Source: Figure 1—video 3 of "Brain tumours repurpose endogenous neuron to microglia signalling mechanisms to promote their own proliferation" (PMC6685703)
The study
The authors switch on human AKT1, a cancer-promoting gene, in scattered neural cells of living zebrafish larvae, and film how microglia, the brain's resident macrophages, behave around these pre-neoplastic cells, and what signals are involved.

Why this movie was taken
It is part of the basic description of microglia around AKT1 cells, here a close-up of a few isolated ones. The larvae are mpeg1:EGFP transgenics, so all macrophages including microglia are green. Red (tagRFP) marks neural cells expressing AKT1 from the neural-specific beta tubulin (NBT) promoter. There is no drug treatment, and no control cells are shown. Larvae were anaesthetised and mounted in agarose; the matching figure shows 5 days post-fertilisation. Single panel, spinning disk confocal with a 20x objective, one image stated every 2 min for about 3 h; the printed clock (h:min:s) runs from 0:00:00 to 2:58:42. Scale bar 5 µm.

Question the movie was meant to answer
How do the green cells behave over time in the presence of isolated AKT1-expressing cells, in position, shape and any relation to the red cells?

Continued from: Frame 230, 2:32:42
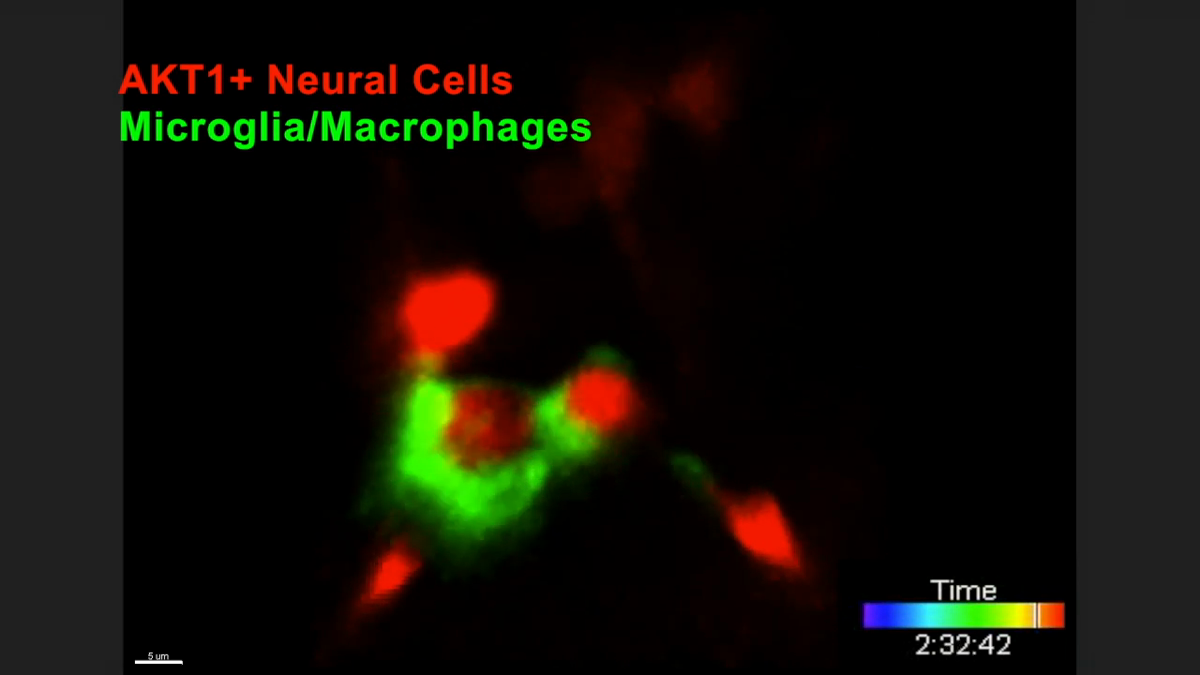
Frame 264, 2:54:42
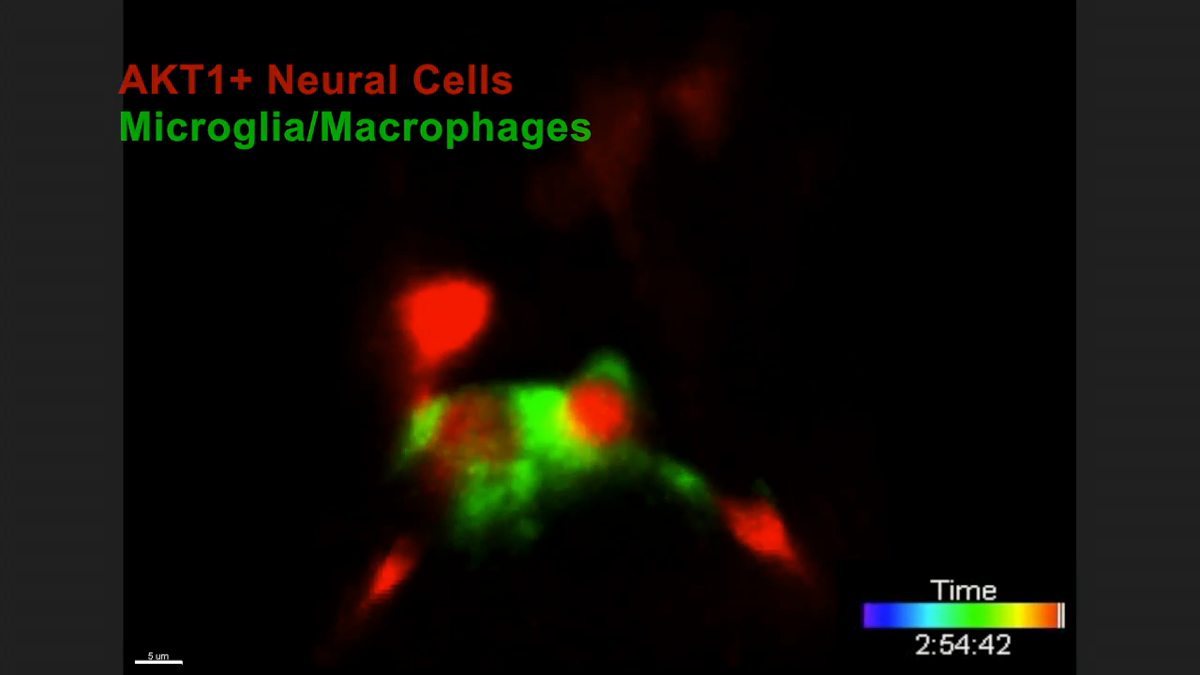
The microglia completes its wrap around the neighbour AKT1 cell, then opens it and wraps the first AKT1 cell again. By 2:40:42 EGFP rings almost the whole neighbour. From 2:44:42 the ring opens on its lower outer side, where dim tagRFP now reaches into the gap, and the flank shrinks to a small patch as EGFP concentrates into a bright mass between the two cells. Over the same minutes the cap on the first cell spreads down its far side, and by about 2:48 EGFP, thick on one side and faint on the other, borders nearly all of that cell. This is probably cytoplasm, perhaps the soma, moving through the microglia as one side retracts and the other extends, although movement in depth could contribute.

The neighbour emerges about 9 µm across, its tagRFP roughly half its earlier level and patchy, but not visibly broken up, which argues against the cup having been a committed phagocytic one. In other work, zebrafish microglia abort about 40% of the cups they form on dying neurons (PMC9674339), so letting go is within their repertoire. Its fate remains unresolved, because EGFP still overlaps it.

The strand to the spindle-shaped AKT1 cell brightens and is rejoined to the mass by 2:44:42. The earlier retraction was therefore at most temporary: the microglia keeps or renews this contact.

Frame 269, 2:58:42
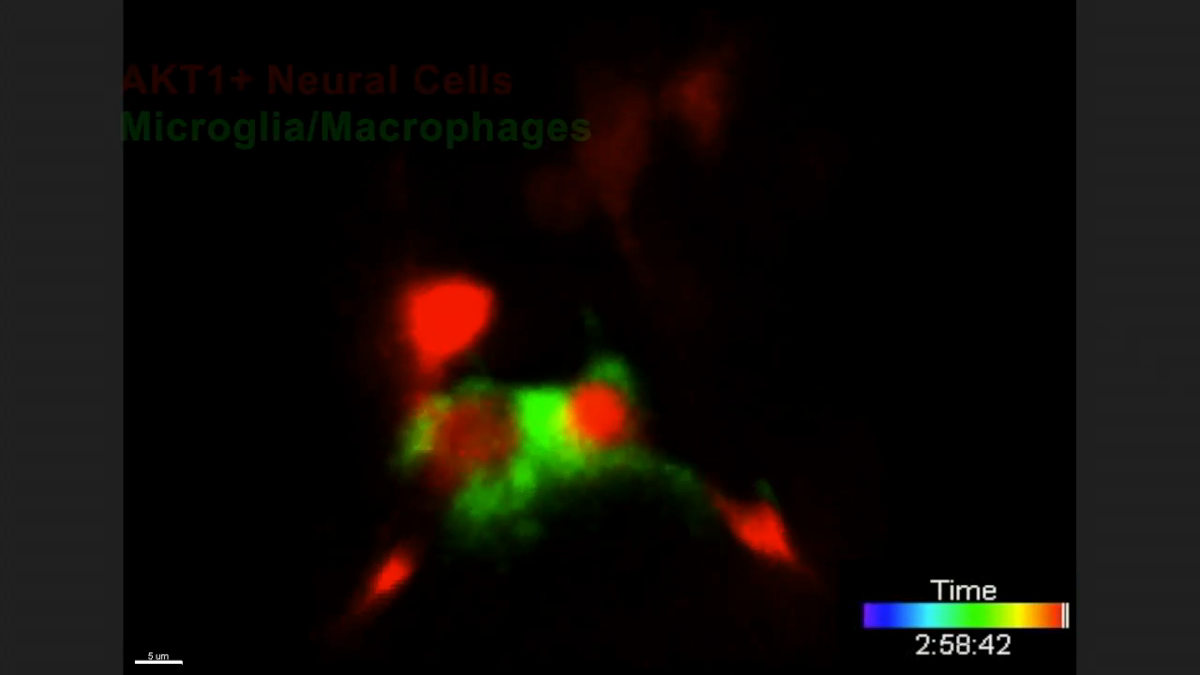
The microglia keeps probing around the AKT1 cells to the end rather than settling or leaving. By 2:56:42 the cap on the first cell sends out a thin, patchy spike a few microns long, still there at 2:58:42, pointing into space without a visible AKT1 target. At 2:58:42 a faint EGFP fringe also rises over the neighbour toward the large AKT1 cell. Both are probably actin-driven protrusions. The arch to the spindle-shaped cell is continuous at 2:56:42, then its swollen end fades within two minutes, perhaps as cytoplasm withdraws or the process leaves focus; a small EGFP spot persists on that cell's far shoulder.

The first AKT1 cell remains bordered by EGFP almost all round. The neighbour again looks round, smooth-edged and about 9 µm across, though dim, so loosening of the wrap has left no visible breakup. Over three hours, the microglial signal has wrapped, released and re-contacted AKT1 cells, with no clear ingestion. That favours sustained, dynamic interaction over phagocytosis, as reported for AKT1 cells in earlier zebrafish work (PMC5821457), but without control cells the movie cannot show that AKT1 causes it.

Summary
Microglia survey the brain with actin filopodia and microtubule-containing branches and, from other work, can engulf dying neurons (PMC9674339). Here mpeg1:EGFP-positive microglia repeatedly wrapped and released tagRFP-marked AKT1 cells. At 0:00:00 one structure already wrapped almost the whole edge of a first AKT1 cell and reached its neighbour, while a bright body lay nearby. The rim then receded, leaving only a pad by about 1:00, as a thick band of EGFP built up along the neighbour and a side process met the spindle-shaped AKT1 cell. The nearby body's signal left the field's edge, but from 1:20:41 a strand linked the contact-holding mass to an elongated EGFP patch. A bright mass appeared at the outer end of this link at about 1:44, crept inward, and merged with the contact-holding mass between 2:22 and 2:26 with total EGFP conserved. EGFP nearly ringed the neighbour by 2:40, opened from 2:44, and wrapped the first cell again by about 2:48. At 2:58:42 the neighbour remained round, though dim, and the microglia was still extending processes. Cytoskeletal protrusion and contraction probably drove this. Whether one or two microglia took part is unresolved.

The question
The movie answers partly. Microglial signal stays at the first AKT1 cell and its neighbour for three hours while constantly reshaping: wrap of the first cell (0:00:00), bridge (0:38:41), pads only (1:00:41), link to a second EGFP structure (1:22:41), deep cup on the neighbour (2:32:42), then the first cell wrapped again with an arch toward the spindle-shaped cell (about 2:48 to 2:56). That is sustained, dynamic contact with several AKT1 cells. No clear ingestion is visible, but the neighbour's tagRFP roughly halves and a small dim tagRFP lobe lies beside it for part of the movie, so its fate is open. Apparent contact could include overlap in depth. With few cells and no controls, the movie cannot show that AKT1 attracts the microglia or what signal is involved; in earlier work contacts with control cells were occasional and short (PMC5821457).

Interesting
1. Two AKT1 cells emerge from near-complete wrapping: the first (0:00 to about 1:00, then wrapped again) and the neighbour (2:32:42 to 2:58:42). This could be reversible inspection or an aborted phagocytic cup; zebrafish microglia abort about 40% of cups on dying neurons (PMC9674339). Release is moderately certain and the mechanism is not. Membrane-labelled microglia, a phosphatidylserine or phagosome reporter and longer three-dimensional imaging would test it.

2. The bright body apparently travels along a process to the AKT1 cells, creeping about 4 µm in the 34 minutes from 1:48 and then merging within four minutes (2:22 to 2:26). One microglia may send out a process, then pull its soma along, or a second may be recruited. Movement is fairly likely, cell number uncertain. Sparse photoconversion and a nuclear marker would distinguish these, and blocking myosin II would test contraction.

3. The first AKT1 cell's visible profile falls from about 8 to 6 µm, but the lower AKT1 cell, touched at most by faint EGFP, shrinks from about 9 to 3 µm, while the large one does not. Tilt or focus drift is likeliest, real shape change possible. It does not obviously explain the neighbour's dimming, since the large and first cells on either side stay bright. Volume measurements with a drift-stable reference would decide.

